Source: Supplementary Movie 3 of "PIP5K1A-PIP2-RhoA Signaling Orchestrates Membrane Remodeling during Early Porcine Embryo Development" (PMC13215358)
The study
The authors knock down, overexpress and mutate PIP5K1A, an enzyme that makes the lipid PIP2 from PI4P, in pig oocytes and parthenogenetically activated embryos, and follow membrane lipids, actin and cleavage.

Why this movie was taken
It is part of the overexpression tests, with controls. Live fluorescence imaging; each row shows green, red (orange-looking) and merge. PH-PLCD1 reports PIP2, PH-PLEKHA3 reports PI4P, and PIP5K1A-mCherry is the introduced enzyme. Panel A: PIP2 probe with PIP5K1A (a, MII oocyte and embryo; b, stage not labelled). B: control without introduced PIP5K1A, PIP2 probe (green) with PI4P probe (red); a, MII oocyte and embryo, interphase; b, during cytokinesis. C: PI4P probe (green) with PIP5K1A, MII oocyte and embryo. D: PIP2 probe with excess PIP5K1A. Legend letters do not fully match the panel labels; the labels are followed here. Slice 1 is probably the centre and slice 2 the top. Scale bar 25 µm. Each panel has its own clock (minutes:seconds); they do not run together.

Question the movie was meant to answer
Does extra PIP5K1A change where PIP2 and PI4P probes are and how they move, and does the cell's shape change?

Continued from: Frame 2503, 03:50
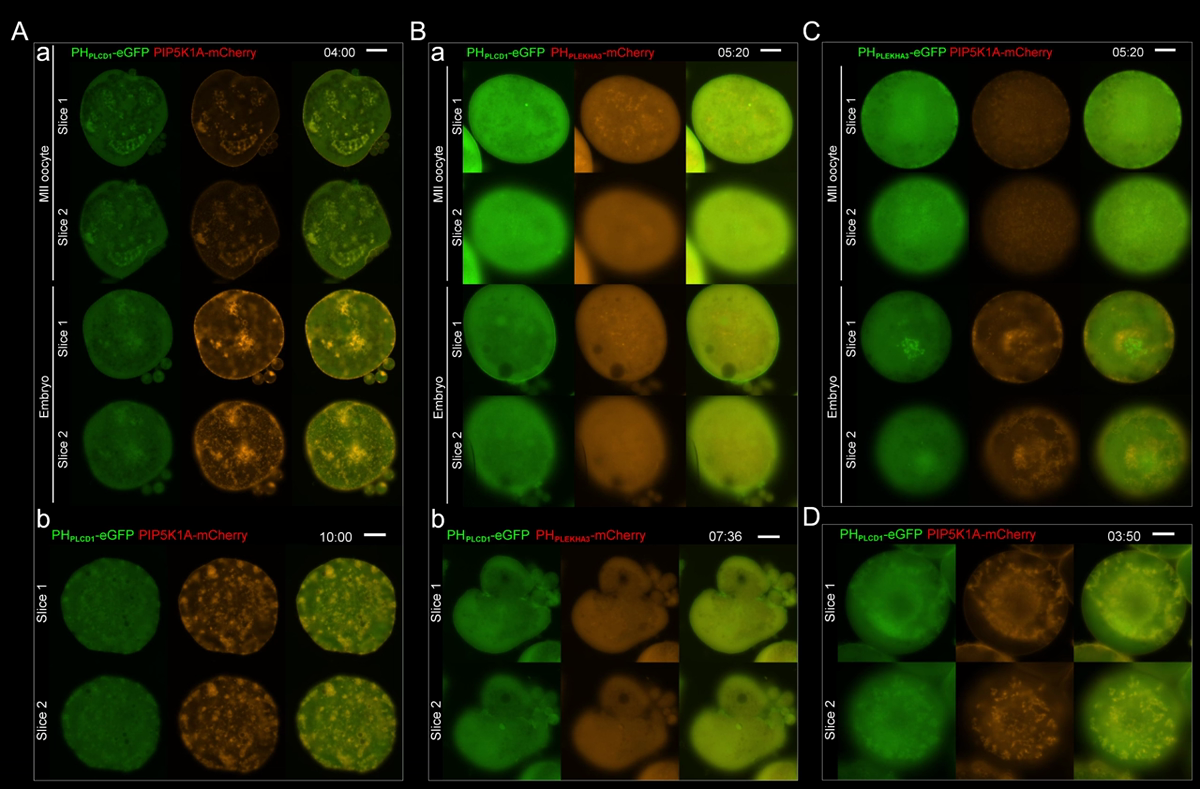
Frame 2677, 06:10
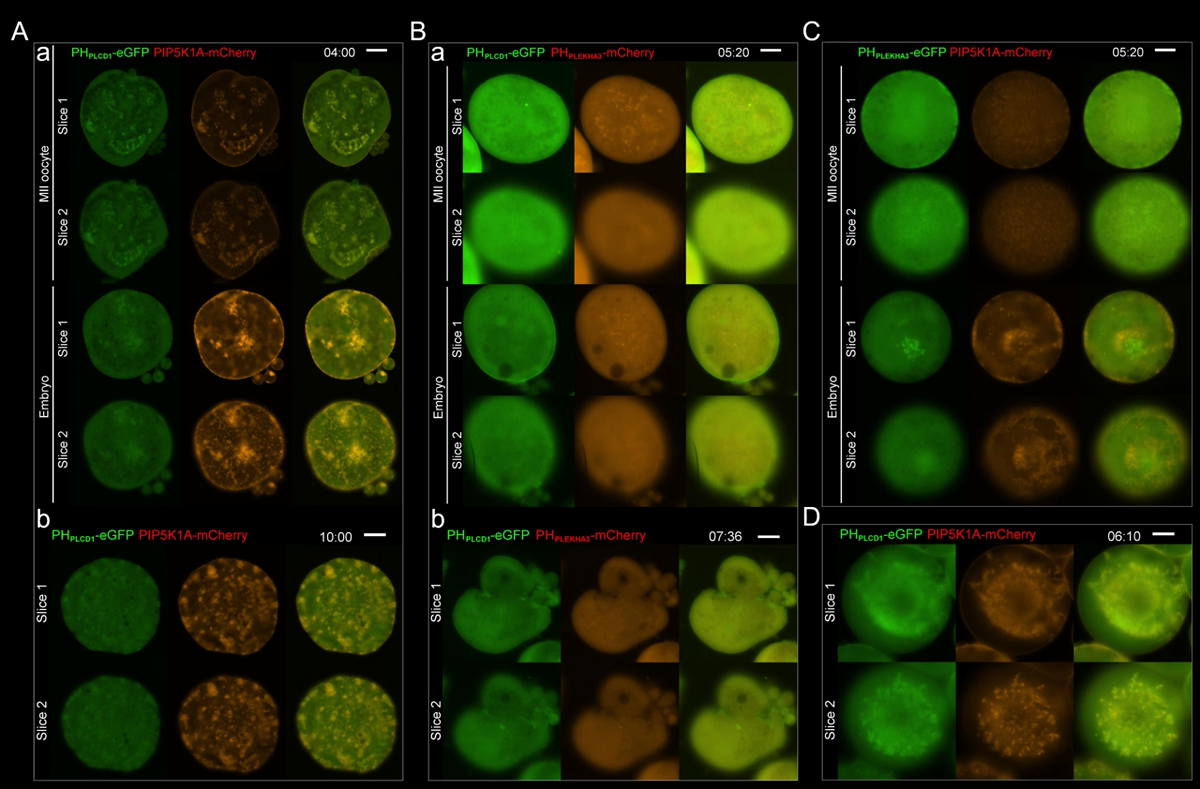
The cell with excess PIP5K1A keeps swelling around an enzyme ring that now hardly moves. Its edge stays round but shifts outward, to a diameter of about 128 µm by 05:50, while the clusters hold an irregular ring about 37 µm in radius around the central zone. The enzyme-poor outer layer inside the faint rim therefore widens mainly because the plasma membrane expands away from the clusters; many clusters in the upper slice are elongated radially. A cortex losing tension, with water entering, would explain this. Actomyosin holding PIP2-rich membranes around the centre could keep the ring in place, but neither actin nor myosin is labelled.

The PIP2 probe now follows the enzyme more closely: it forms a brighter, ragged inner zone and, by 06:10, clear upper-slice patches at many cluster sites. These patches gain contrast faster than the probe's total signal, and PIP5K1A does not brighten in step, so bleed-through becomes less likely and local PIP2 production more plausible, although crowded membranes could also concentrate the probe. The paler outer layer still holds diffuse probe, suggesting that it is cytoplasm.

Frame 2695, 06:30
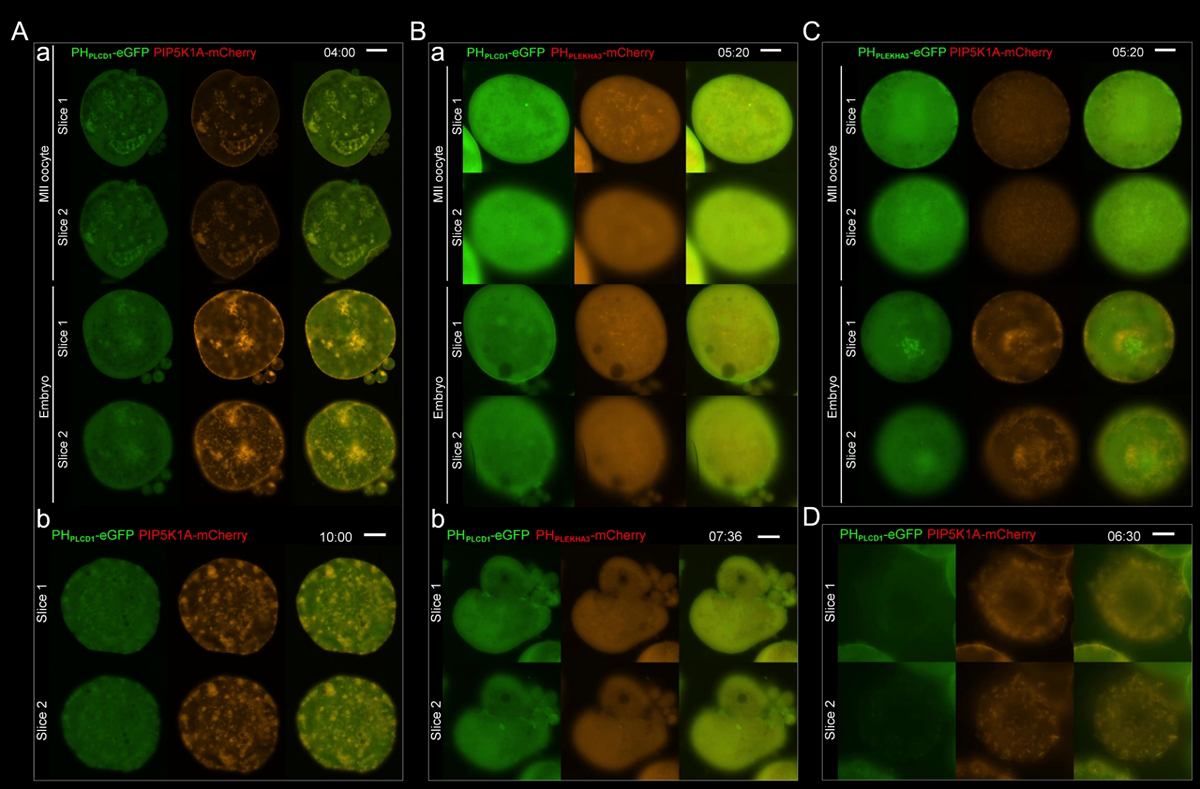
The cell with excess PIP5K1A has probably burst. Between 06:20 and 06:30 its thin enzyme-marked rim disappears and it loses nearly all its PIP2-probe signal, from the inner zone, outer layer and upper-slice patches alike, while neighbours keep theirs, so general bleaching or an illumination failure is unlikely. PIP2 loss alone would release the probe into the cytoplasm; its near-disappearance together with the rim suggests a ruptured plasma membrane let it diffuse out. In other cells this PH domain exchanges quickly between lipid and cytosol, so even bound probe could drain away; a few very faint dots remain. The loss therefore does not show that PIP2 was consumed, although calcium entry could also deplete it, as an ionophore does within minutes in CHO cells (PMC6794296).

PIP5K1A dims by about a quarter and its clusters blur, but the inner ring remains, as expected for enzyme held on membranes. With enzyme signal still present, the nearly empty PIP2 channel argues strongly against bleed-through having made the earlier patches. The swelling is a likely cause: plasma membrane stretches only 2–3% before lysis (PMC4592969), so a cell that keeps expanding must use up folded membrane. Enzyme overload could have weakened the cortex and allowed this, but injection damage, phototoxicity or a dilute medium remains possible in one cell.

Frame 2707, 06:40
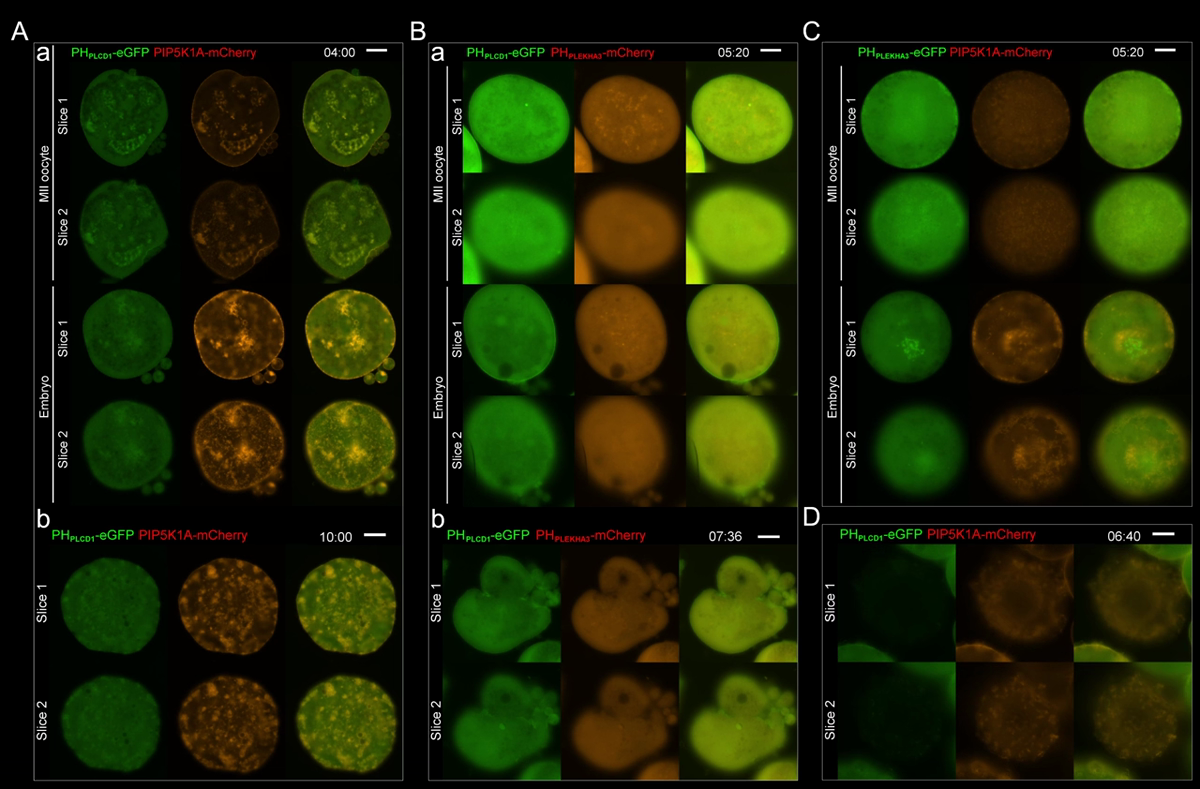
The lysed cell is now washing out, leaving a shell of enzyme-bearing membrane. At 06:30 a faint PIP2-probe haze still filled the cell and the space around it; by 06:40 that haze has mostly gone while the neighbours keep their signal. This fits soluble probe escaping through a ruptured plasma membrane and diluting into the medium, and supports lysis over PIP2 breakdown alone, which would have left the probe in the cytoplasm.

PIP5K1A divides into two pools. The diffuse part around the inner ring drops by roughly another quarter, probably unbound enzyme escaping, while the upper-slice clusters stay in place with nearly unchanged contrast, so this enzyme is probably still held on membranes or a residual cytoskeleton. The remains do not visibly collapse, but their ragged margin is that of the former cluster ring, inside the vanished outer edge; gelled yolky cytoplasm or linked membranes may hold it together. PIP2 can no longer be judged in this cell, because nearly all its reporter has gone.

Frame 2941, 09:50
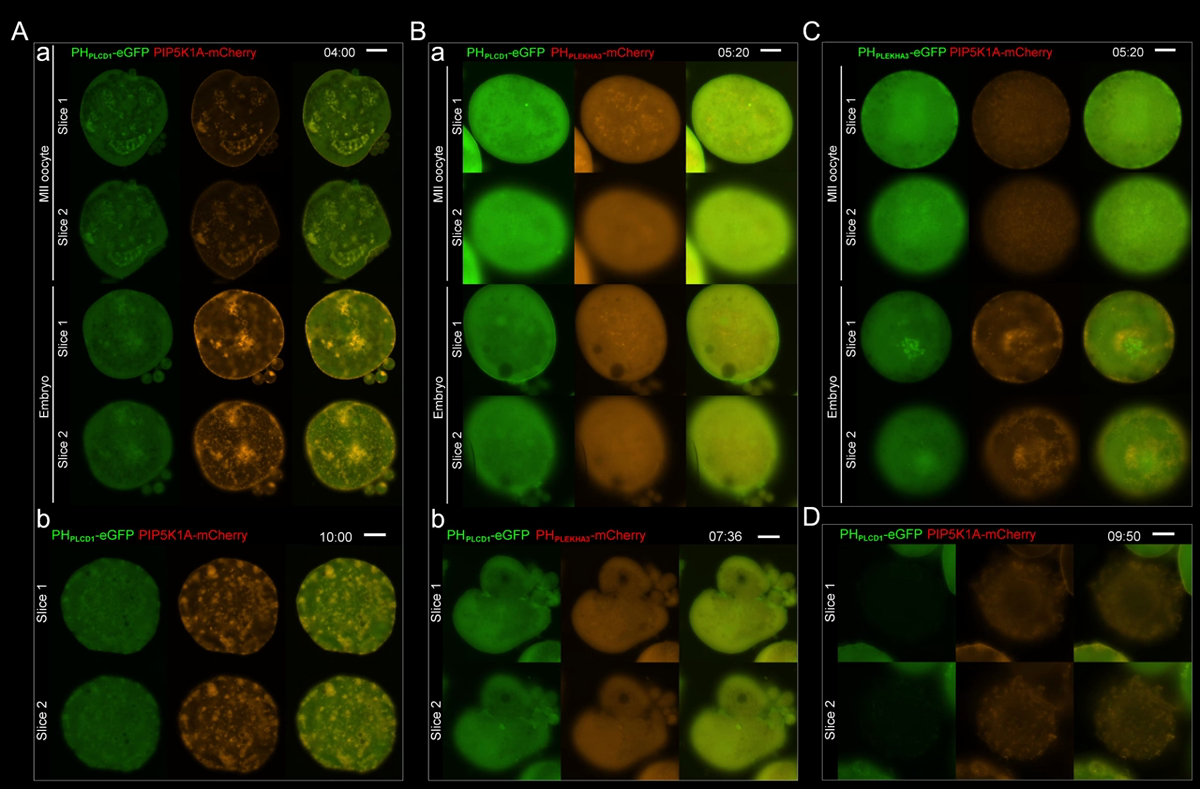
The lysed cell does not recover, yet its enzyme-bearing remains are stable. The PIP2 probe, which drained within seconds, stays near background through 09:50 apart from a few very faint dots at cluster sites, while neighbours keep theirs. PIP5K1A hardly changes once the first loss is over: from 06:40 to 09:50 the inner ring keeps almost all its signal, and the clusters around the ragged edge and in the upper slice keep their number and contrast. Enzyme that stays this long in an open cell must be firmly held, probably on membrane or a residual, insoluble cytoskeleton, whereas the freely exchanging probe has gone.

The remains keep their size and ragged, bumpy margin. The bumps are better read as leftover clusters and membrane than as protrusions driven by PIP2 and actin, since a ruptured cell should lose the ATP that lipid synthesis and actin assembly need. Neighbours shift alongside, with two now visible at one side, so slight movement of the remains may be passive.

This late phase therefore says nothing about PIP5K1A's normal action. The other panels' clocks are stopped.

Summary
PIP5K1A makes PIP2 from PI4P, and in other cells PIP2 at the plasma membrane anchors actin. Here the added enzyme occupied both the cell edge and internal membranes. In panel A's MII oocyte, PIP2 probe and enzyme shared internal patches and a crescent of compartments, already present by 01:00 and stronger by 04:00, while oocyte and embryo shrank. The embryo kept a bright enzyme rim and clusters but mostly diffuse PIP2 probe. With PI4P probe, both cells swelled (about 10% in diameter by 05:20), and the embryo built up enzyme around a PI4P-probe cluster that persisted. In panel D the enzyme band contracted by 03:50, then stayed put while the cell swelled to about 12% more diameter by 05:50; PIP2-probe patches matched the enzyme by 06:10, and the cell probably burst at 06:20–06:30. Controls deformed without swelling: the oocyte became oval by 04:40, and one embryo constricted unequally by 03:20, with PIP2 probe at both cleft tips from about 04:00, without visibly separating. If these clocks actually read hours:minutes, slow expression and cleavage would fit better.

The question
Partly. Extra PIP5K1A is associated with PIP2 probe on internal membranes: panel A's oocyte at 01:00–04:00 and panel D at 06:10 show patches at enzyme sites that the controls in panel B lack. The effect is inconsistent, because panel A's embryo and the unstaged cell (05:40–10:00) have abundant enzyme but largely diffuse probe. It is also not unique to the enzyme: in a companion movie, an embryo given much actin probe (UtrCH) but no PIP5K1A shows similar PIP2-probe dots and crescents. PI4P probe became more compact beside the enzyme in panel C's embryo and sharpened along the oocyte edge; no depletion is visible, though this probe mainly reports Golgi PI4P. Shape does change, but not one way: three enzyme-expressing cells swelled (panels C and D), three shrank (panel A), and controls without enzyme became oval or constricted (panel B). Swelling followed by lysis is the clearest candidate effect. The weakly expressing oocyte swelled as much as its companion, so medium or handling is not excluded. Few cells, uneven expression and unlabelled actin prevent a causal claim.

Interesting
PIP2-positive internal compartments: the oocyte's crescent recalls the plasma-membrane-derived, PIP2-rich vacuoles that active ARF6 makes by activating PIP5K in HeLa cells (PMC3769341). Colocalisation is clear; that origin is a guess. Similar structures with excess actin probe, and PIP2-probe patches with the K365N/K366N mutant enzyme in a companion movie, suggest that trapping actin or membrane might suffice without extra synthesis. Test with a proven kinase-dead PIP5K1A, a low-dose actin probe, and endosome markers.

PI4P beside its consuming enzyme: the embryo's compact PI4P-probe cluster persists within enzyme-rich membranes. It may be Golgi-derived membrane with rapid PI4P resupply, or a pool the enzyme cannot reach. Persistence is fairly certain, the mechanism is not. Test with Golgi markers, PI4-kinase inhibitors, a plasma-membrane PI4P probe, and a probe-only embryo imaged alongside.

Swelling before lysis: panel D's cell would have gained about 40% in volume as a sphere while its enzyme clusters moved inward, and its rim and probe then vanished within one 10-second clock step. One reading is that PIP2 and its kinase leave the cell edge for internal membranes, so the cortex loses tension and the membrane yields; lowering active ezrin, which PIP2 activates, does reduce membrane tension in epithelial cells (PMC4592969). Swelling is certain, lysis likely, the link a guess from one cell. Test with an impermeant dye, a calcium reporter, cortical tension measurements, controlled osmolarity, and graded enzyme doses.

